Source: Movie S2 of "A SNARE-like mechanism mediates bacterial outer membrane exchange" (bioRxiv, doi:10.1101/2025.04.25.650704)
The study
The authors use quantitative microscopy to study how cells of the social soil bacterium Myxococcus xanthus recognise kin and exchange outer membrane material. This involves the cell surface receptor TraA and its outer membrane partner TraB. Earlier work showed that fluorescent fusions of these proteins can gather into foci where cells touch.

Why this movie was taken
It is part of the counting of protein molecules in foci between adjacent cells. One strain expresses both TraB-GFP and TraA-mCherry. Living cells lie on a 1.5% agar pad. A beam-splitter shows the same field twice, in greyscale: TraB-GFP on the left, TraA-mCherry on the right. Both fluorophores are deliberately photobleached at the same time, with 488-nm and 561-nm lasers, so loss of signal is part of the method. Images were recorded at 5 Hz (200 ms per frame), played in real time according to the caption; the file contains repeated frames. No clock or scale bar is visible; the stated effective camera pixel is 160 nm.

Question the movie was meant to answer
Where is each protein's signal, how does it change during bleaching, and how many molecules of each are in a focus?

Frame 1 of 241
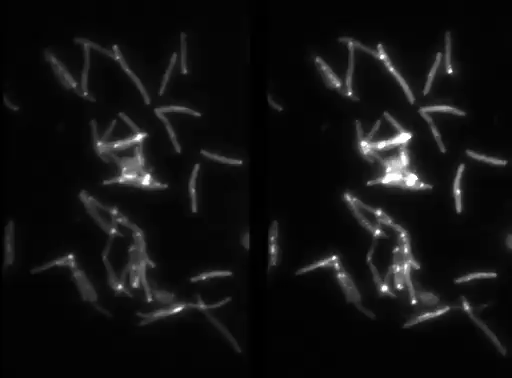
Myxococcus xanthus cells recognise kin through TraA, a variable surface receptor that works with its outer membrane partner TraB. From earlier work, matching TraA on two touching cells is thought to bind across the gap, gathering mobile TraA/TraB into foci that precede outer membrane fusion and the exchange of lipids and lipoproteins. All these cells make the same TraA, so any neighbours should be compatible.

At the start of illumination, both proteins already occupy two pools. A dimmer signal runs along whole rods, including isolated ones, as expected for protein spread through the envelope. Brighter foci sit mainly where poles meet, cells cross or flanks lie together, and most TraB-GFP foci have a TraA-mCherry counterpart, consistent with joint recruitment. The crowded group is brightest, but stacked cells add their signals there, so it is poor evidence of enrichment. A few lone rods also carry a spot in both channels. In earlier imaging, isolated cells were uniform and foci disappeared rapidly once cells separated (PMC6626042), so remnants of old contacts should be short-lived; two daughters still joined end to end, or aggregates, are other guesses.

Bleaching will now destroy fluorophores, not necessarily remove proteins. Comparing a focus's initial intensity with that of one fluorophore, probably from late single-molecule steps, can estimate copy number. Brightness across the two channels does not by itself give the TraA:TraB ratio.

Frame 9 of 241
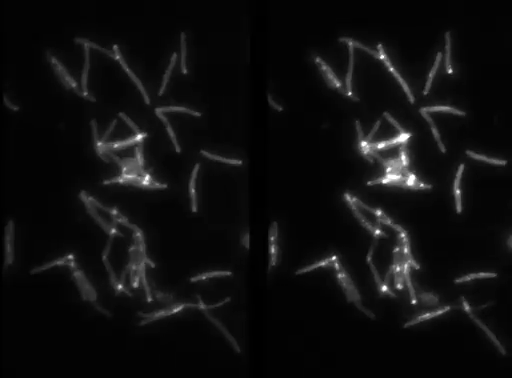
Illumination is beginning to destroy fluorophores in both protein pools, while the foci hold their places. Along cells, TraB-GFP falls by about 15% and TraA-mCherry by at least as much, close to 20%; TraA-mCherry looks steadier only because its brightest patches are still saturated. This fading comes on gradually and is shared by isolated cells and groups, so it fits bleaching rather than TraA/TraB leaving contacts. In the crowded group, the merged glare shrinks as signal falls below display saturation, which should not be read as foci contracting.

The paired foci at touching poles and crossings stay put, as do the spots on lone rods, so these sites are stable for at least this interval, no more than about 1.6 s. Individual molecules could still be swapping in and out, because the whole field bleaches together. Cells do not visibly move, but gliding at a few micrometres per minute would barely show yet.

The rounded body by the lower bundle loses its GFP-channel signal unusually fast, by about 40%, and the bright pair of rods beside it by about 30%, while both fade less in the other channel. Fast-bleaching autofluorescence, perhaps from damaged cells, is one possible cause.

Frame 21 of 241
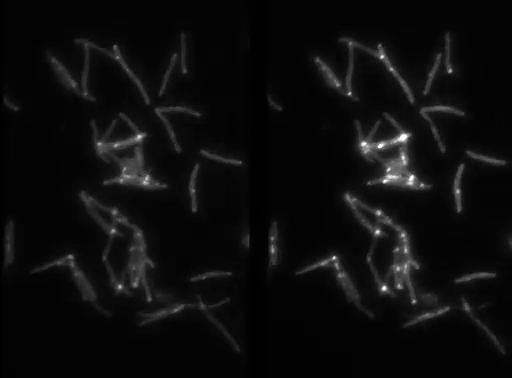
TraA and TraB remain clustered at the same contacts while bleaching thins the fluorescent population of both. Over at most another 2.4 s, TraA-mCherry falls to somewhat under two-thirds of its starting level along rods and TraB-GFP to about 70%, so the two fluorophores are being lost at similar rates. The loss is smooth, with no focus visibly dropping out in one step, as expected if each still holds many working fluorophores; steps in dimmer foci could be hidden at this display scale.

In the crowded group, falling TraA-mCherry glare separates into several compact spots and short bars, many matched by TraB-GFP. Receptor there is therefore concentrated in discrete patches, probably at separate contact sites, rather than spread evenly over the stacked envelopes. These patches were most likely present from the start but masked by saturation, so they are not new assembly.

Foci at meeting poles and the spot on a lone curved rod keep their positions, and cells show no visible gliding. The rounded body continues to fade in the TraA-mCherry channel.

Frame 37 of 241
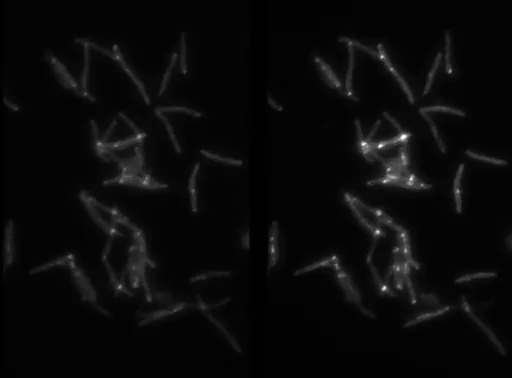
TraA and TraB stay clustered at the same contacts as bleaching continues, over at most another 3.2 s. About half of each protein's starting signal along cells is now gone, though the remaining fraction varies between cells, probably because laser exposure is uneven. Pole-to-pole foci and the spot on the lone curved rod persist, with no visible merging, splitting or new assembly. About 7 s into the movie at most, this supports stable sites rather than fixed molecules: in earlier FRAP work over minutes, bleached contact foci refilled with unbleached TraA from elsewhere on the cells (PMC6626042).

In the bundle, TraB-GFP foci fade in step with the cell body around them, so their contrast hardly changes; that argues against net dispersal and for shared bleaching. The crowded group is more mixed. Its bright TraB-GFP patch near one end of the base loses contrast while the TraA-mCherry partner keeps it, but other patches there stay distinct. TraB could be leaving that one patch, though faster bleaching or a fast-bleaching background is simpler. The haze over the stacked cells fades at least as fast as isolated rods, so it gives no sign of a long-lived autofluorescent layer.

No single-step losses are evident, and gliding remains undetectable.

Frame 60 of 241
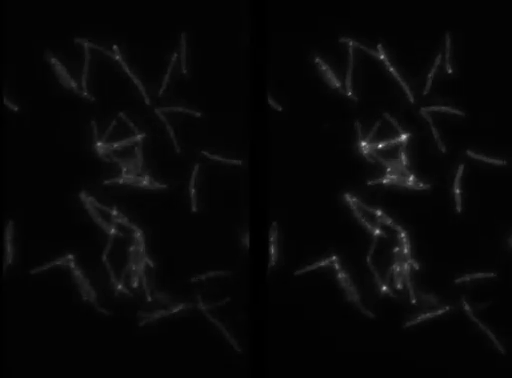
TraA and TraB remain clustered at the same contacts while bleaching leaves progressively fewer working fluorophores, over at most another 4.6 s. Along cells both proteins now lose about 7% of their remaining signal per second, somewhat less than at the start, and each is down to roughly 35–40% of its initial level. On the cell bridging the top of the crowded group, the bright TraA-mCherry bar reads more clearly as separate spots near its contacts, probably patches that were already there and are emerging as the overlapping signal fades.

One end of that bridging cell loses more than half of its TraB-GFP focus while the other end's focus barely fades, yet TraA-mCherry marks both. The fading focus was the brighter of the two at the start, so a smaller starting supply does not explain it. It fades along with the bridging cell's own envelope, whereas the persistent end is where several other cells' poles also meet; those cells may bleach more slowly and contribute TraB. Uneven exposure could add to the difference, and selective TraB departure is possible but unsupported.

The lone curved rod keeps its central spot in both channels, so its cluster also outlasts roughly 12 s without a visible neighbour. No clear single-fluorophore steps or gliding are visible.

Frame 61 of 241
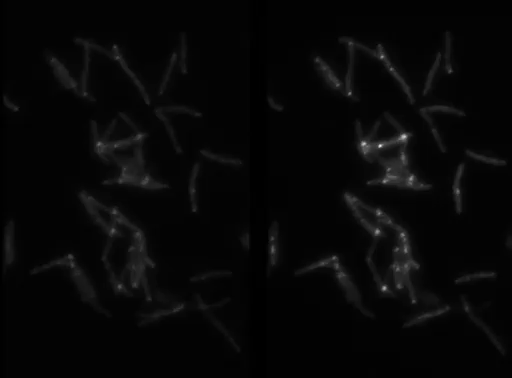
TraA and TraB show no convincing redistribution over this single step of at most 0.2 s. TraA-mCherry remains concentrated at the same touching poles and crossings, and at the spot on the lone curved rod, and the brighter TraB-GFP foci also hold their places. In Myxococcus both proteins move within the outer membrane, though more slowly than a lipoprotein reporter (PMC6626042), so in this time a free molecule would probably cover only a fraction of a micrometre. The interval is therefore too short to test whether individual molecules exchange between foci and the surrounding envelope.

Faint TraA-mCherry speckles along several rods and flanks smooth out abruptly, together, across unconnected cells, and the whole field dims at once by about 10% in TraB-GFP and 7% in TraA-mCherry. Bleaching has been removing only about 1.5% per frame, and a similar drop came exactly 30 frames earlier, so a periodic refresh of the video compression explains this better than many small clusters dissolving. Such weak speckles should not be counted as receptor clusters, nor these drops as single-fluorophore bleaching steps; the persistent bright foci are the safer evidence.

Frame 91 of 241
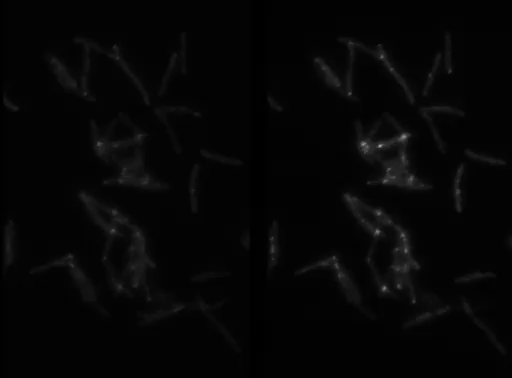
TraA and TraB keep their clusters at the same contacts for at most another 6 s, while bleaching takes both to about a quarter of their starting signal along cells. The TraB-GFP focus at the thin curved cell's lower tip, beside the bundle, loses about half of its excess, roughly in step with TraB-GFP along cells generally; its TraA-mCherry partner keeps about two-thirds. The simplest reading is that the site persists and its GFP is running out, although this cannot exclude some TraB leaving. TraB-GFP still marks the left end of the bridging cell. That focus started dimmer than the one at the other end, so it has faded more slowly rather than begun with more working GFP.

TraA-mCherry falls smoothly apart from the refresh at the end of the interval. At that same end, a second patch, ring-like at times, lies beside the bright spot throughout, so this contact probably holds several neighbouring patches, or receptor around a cell pole. Counting it as one focus would inflate TraA copy number.

Faint new speckles on scattered rods are not reliable clusters. Cells show no gliding, and foci no clear single-fluorophore steps.

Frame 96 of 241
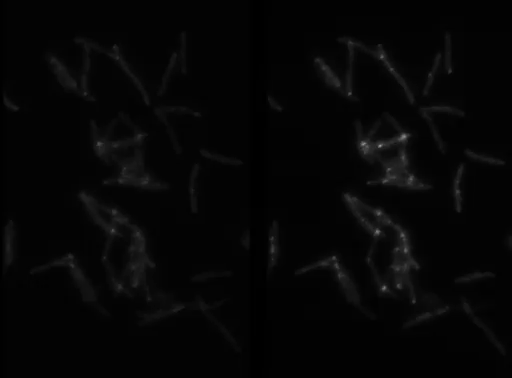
TraA and TraB show no resolvable rearrangement over at most another 1 s. TraA-mCherry still marks the same touching poles, crossings and flanks, including the thin curved cell's lower tip, where its TraB-GFP partner is now weak. Neither protein loses more than about 1% of its signal, although recent bleaching would predict about 5%. The display is probably carrying detail over after the last compression refresh, so this near-standstill does not show that bleaching has slowed, and no focus shows a convincing single-fluorophore step.

At the left end of the bridging cell, the TraA-mCherry spot and the second patch beside it both persist. Only the patch's fine outline shifts slightly, which probably reflects noise or compression rather than receptor patches merging. A ring around a pole is therefore not secure, but more than one patch at this contact still fits. The lone curved rod keeps its central TraA-mCherry spot, and cells show no gliding.

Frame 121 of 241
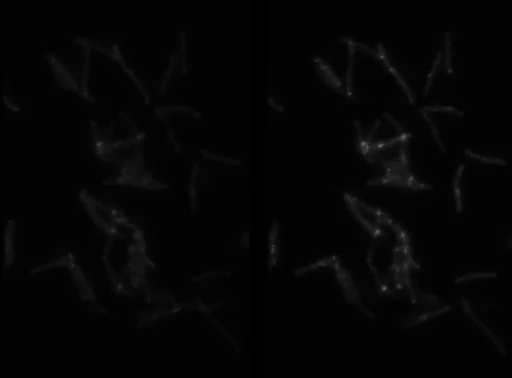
TraA and TraB hold their places at the main contacts for at most another 5 s, while bleaching leaves both diffuse pools at just under a fifth of their starting signal. TraB-GFP, dimmer from the outset, is now a faint cell outline with a few residual foci. It still marks the left end of the bridging cell, and more weakly the bundle's upper junctions and the thin curved cell's lower tip. It becomes hard to distinguish at several other sites where TraA-mCherry persists, including the lone curved rod. That rod's persistent receptor spot favours loss of working GFP over disassembly of the cluster, though TraB departure is not excluded.

TraA-mCherry dims by about a fifth and keeps its strongest foci. A weak spot midway along the thin cell beside the bundle, and another at the base of the crowded group, vanish near the end of the interval. This looks like single-step bleaching, but fine detail changes abruptly across unconnected cells at the same moment, so renewed video compression is more likely. Cells still show no gliding.

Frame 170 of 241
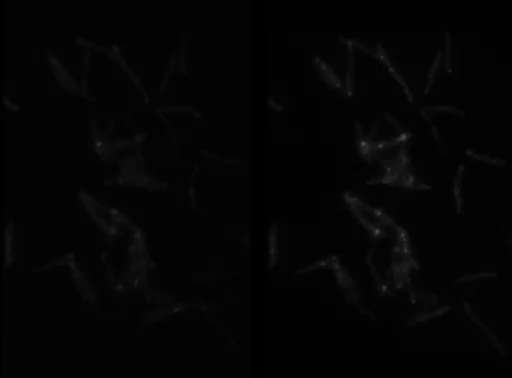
TraA and TraB still mark the same contacts after at most another 9.8 s, and bleaching has taken most of the TraB-GFP signal close to the cell background. A weak TraB-GFP focus survives at the left end of the bridging cell, with fainter ones at the lower tip of the thin curved cell and in the bundle. The cell outlines that remain could be the last diffuse TraB-GFP or autofluorescence; without cells lacking the fusion they cannot be assigned, so they should not be counted as TraB.

TraA-mCherry declines gradually across the field, yet both ends of the bridging cell and the bundle's main junctions stay enriched. The lone curved rod's central spot fades towards its cell body over several seconds, which fits progressive bleaching, though receptor dispersal cannot be excluded.

Near the end, spots at the base of the crowded group and low in the bundle blur or disappear together. They could be bleaching, but renewed compression across separate groups is likelier, so they are poor evidence for single-fluorophore steps. No gliding is evident.

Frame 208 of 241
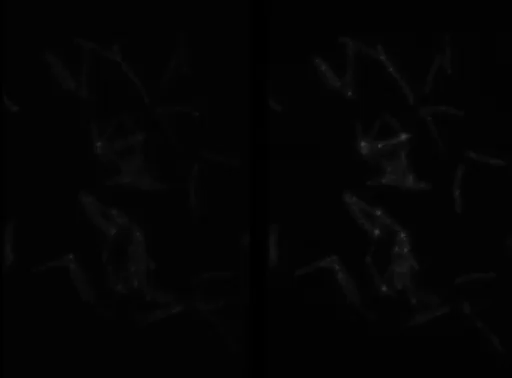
TraA stays enriched at the same contacts for at most another 7.6 s, while bleaching brings TraB-GFP still closer to the cell background. TraA-mCherry loses only a little more signal. Its foci remain at both ends of the bridging cell, at the bundle's main junctions and at the lower tip of the thin curved cell. At that tip the TraB-GFP partner becomes hard to separate from the outline, and TraB-GFP stays clearest at the left end of the bridging cell. The persistent receptor again favours exhausted GFP over a dismantled site.

The lone curved rod still carries a faint central TraA-mCherry spot, so the earlier fading did not mark its complete loss.

Weak spots at the base of the crowded group sharpen and then blur. Permanent bleaching cannot restore signal, so compression, or possibly mCherry blinking, explains this better, and these are not countable steps. Late in the interval, the bridging cell's inner spot draws into a thin line, again more likely compression than receptor spreading. No gliding is evident.

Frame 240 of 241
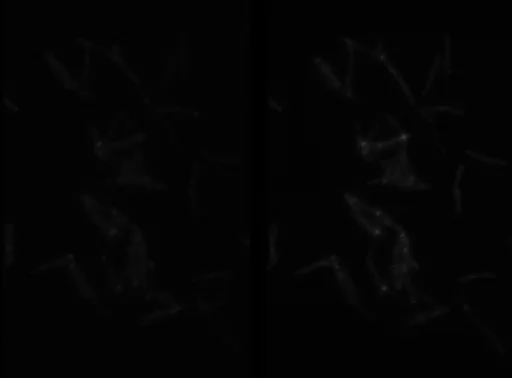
TraA and TraB end the movie clustered at the same contacts, with both bleached to about a tenth or less of their starting signal along cells after at most another 6.4 s. TraA-mCherry, brighter from the start, still marks both ends of the bridging cell, the bundle's main junctions and the thin curved cell's lower tip. TraB-GFP persists at the bridging cell's left end and, faintly, at a bundle junction and that lower tip, so some partner protein clearly remains there.

The bridging cell's inner TraA-mCherry spot, a pole spot in the upper group and the lone rod's central spot fade into their cell bodies near the end. Because they soften together, compression remains likelier than single-fluorophore steps.

Over up to 48 s, gliding at a few micrometres per minute would have carried a cell about 2 µm, yet cells stay in place to within about 0.2 µm. The movie therefore shows stable foci at stationary contacts, not their fate when cells separate. Such foci need not mean exchange: in earlier work, nonmotile cells formed TraA foci but transferred no cargo (PMC6626042). Copy numbers still require raw intensities and a single-fluorophore calibration.

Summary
TraA is a variable surface receptor that works with TraB. From earlier work, matching TraA on touching *Myxococcus xanthus* cells is thought to bind across the gap, gathering both proteins into foci that precede outer membrane exchange. This movie shows foci that already exist; neither their assembly nor any exchange is visible. At the start, both proteins occupy a dim pool along whole rods and brighter foci, mostly at touching poles, crossings and flanks.

Bleaching then removes working fluorophores of both at similar rates while most foci keep their places. By about 7 s, roughly half of each signal along cells is gone and discrete TraA-mCherry patches have emerged from the crowded group's glare. By about 18–24 s, only a fifth to a quarter remains: TraB-GFP, dimmer from the start, is mainly faint outlines with residual foci, while TraA-mCherry still marks many contacts. By about 48 s, about a tenth or less remains and only the strongest foci are clear. Times are upper limits. The cells show no gliding, so the clusters are stable as sites at stationary contacts. Individual molecules could still exchange, as earlier FRAP showed over minutes (PMC6626042), and foci alone do not prove exchange, since nonmotile cells formed TraA foci without transferring cargo in that study.

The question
The movie answers this partly. Frame 1 shows where the proteins are: most TraB-GFP foci have TraA-mCherry partners, and both proteins also lie along rods. Frames 37, 91, 121 and 240 show how signal changes: along cells TraA-mCherry halves in about 7 s and TraB-GFP in about 8 s, and both then lose a falling fraction per second. TraA-mCherry foci stay visible longer mainly because they start brighter, although some TraB-GFP foci in the crowded group do fade faster than their partners. Because isolated rods and contacts fade together in place, and bundle foci keep most of their contrast for the first several seconds, bleaching explains the loss better than dispersal. Bleaching is uneven across the field, so single foci are best compared with their own cell. Copy number is not answered. Early saturation hides starting intensities; a compression refresh, roughly every 30 frames at first and more often later, makes false steps across the whole field; and overlapping patches and background complicate counting. Raw intensities and single-fluorophore calibration are needed; brightness across channels does not give the TraA:TraB ratio.

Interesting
The lone curved rod carries a central spot of both proteins without a visible neighbour. The spot is clear, but its origin is uncertain. Foci vanished rapidly after separation in earlier imaging (PMC6626042), which makes an old contact less likely; a forming division site, two daughters still touching end to end, or an aggregate could explain it. Following such cells through division, with a division marker, would distinguish these.

Two rods meeting at their poles in a V, beside the upper group, show at most weak enrichment where they meet, although both make the same TraA. Proximity may not suffice; the contact could be recent or not membrane-to-membrane. I am moderately sure a strong focus is absent. Watching new contacts form, with a membrane dye, would test this.

The bridging cell's two ends keep TraA-mCherry, but TraB-GFP persists much better at the left end, although that focus started dimmer. The other end fades with the bridging cell's own envelope, so the difference may reflect which cells contribute TraB, or uneven exposure, rather than TraB leaving. Confidence is low. Calibrated counts across many foci under even illumination, repeated with swapped fluorophores, would test it.

